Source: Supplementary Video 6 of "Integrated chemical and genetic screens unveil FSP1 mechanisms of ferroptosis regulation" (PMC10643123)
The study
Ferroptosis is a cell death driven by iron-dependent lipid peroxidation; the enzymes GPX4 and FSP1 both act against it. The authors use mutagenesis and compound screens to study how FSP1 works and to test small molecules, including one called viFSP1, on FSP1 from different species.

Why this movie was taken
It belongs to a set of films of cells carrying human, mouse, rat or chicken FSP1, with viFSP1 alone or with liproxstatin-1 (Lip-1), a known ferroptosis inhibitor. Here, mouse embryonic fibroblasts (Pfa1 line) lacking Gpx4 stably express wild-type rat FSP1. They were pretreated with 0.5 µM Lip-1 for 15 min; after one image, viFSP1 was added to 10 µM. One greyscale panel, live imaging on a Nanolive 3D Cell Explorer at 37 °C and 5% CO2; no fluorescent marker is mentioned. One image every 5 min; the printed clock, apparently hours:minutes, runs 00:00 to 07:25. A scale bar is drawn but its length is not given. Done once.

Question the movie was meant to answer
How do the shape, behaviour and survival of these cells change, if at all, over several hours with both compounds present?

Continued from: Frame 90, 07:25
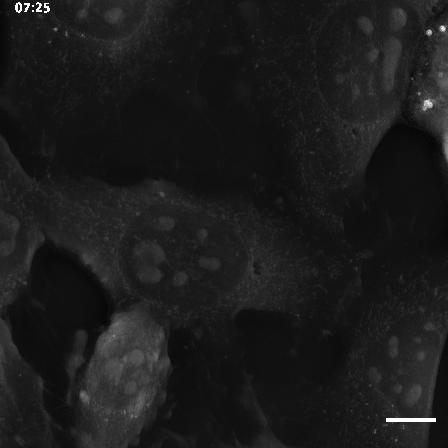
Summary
These Gpx4-null fibroblasts cannot detoxify phospholipid hydroperoxides with GPX4. From other work, FSP1 protects such cells by regenerating radical-trapping quinones (PMC10516921). viFSP1 should block that route, while Lip-1 traps the radicals directly.

From 00:00 to 02:20, the cells bleb, ruffle, spread and recoil reversibly, which needs working actin, adhesions and energy supply. The large flat fibroblast migrates, rounds by 02:30 and reaches anaphase by 02:40; its daughters respread by 03:10 and 03:25. A second cell contracts by 03:25, separates its chromosomes by 03:45 and has respreading daughters by 04:15. The first daughters part by 04:15 and the second daughters by 04:40, leaving a thread that is gone by 04:45.

Later, cells crawl in and spread, so visible cells cover about a third of the field at first and about three-fifths at the end, while actomyosin tension opens and closes gaps. One original cell recoils by 04:55, pushes out lobes and becomes lumpy, smooths by 06:35 and contracts again by 07:25. No resolved cell balloons or ruptures.

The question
With both compounds present, the visible cells stay alive and active for 07:25. Their shapes change continually, but through migration, contraction and division rather than ferroptotic ballooning. The main evidence is respreading of daughters at 03:25 and 04:15, and flat, crawling cells with distinct nucleoli at 07:25.

The companion film of rat FSP1 cells given viFSP1 alone looks very different. Cells there withdraw and round into dense bodies by 03:30, and by 06:00 to 07:25 several swell and turn pale around stark nuclei. A cell there also furrows at 02:25, but its daughters stay round and merge back into one body by 04:10. Dense rounding and furrowing therefore do not prove health; staying spread, respreading and migrating do.

The comparison supports rescue by Lip-1 and makes it unlikely that these cells survived only because viFSP1 cannot act on rat FSP1. It remains limited: each condition was filmed once, in one small field, several cells leave view, hazy bodies are unresolved, and neither FSP1 activity nor lipid peroxidation was read.

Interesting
Without Lip-1, the companion film's furrow regresses; here both divisions end in separated daughters. Peroxidised membranes may fail at abscission or at re-attachment, but one cell shows this. Filming many divisions with a lipid-peroxidation probe and a midbody marker, adding Lip-1 at different times after anaphase, would test it.

Small dark vacuoles appear beside nuclei (04:40, 07:25). They could be macropinosomes, swollen endosomes or mild drug stress. Their presence is fairly certain, their cause is not. Dextran uptake, LAMP1 labelling and vehicle, single-drug and combined treatments would separate these.

Two neighbouring cells carry bright refractile bodies, and one keeps them in view to the end. They are probably lipid droplets, where in other work FSP1 protects stored neutral lipids from peroxidation (PMC12611765). Any link to protection here is a guess. BODIPY staining, a lipid-peroxidation probe and tagged FSP1, with and without viFSP1, would test it.

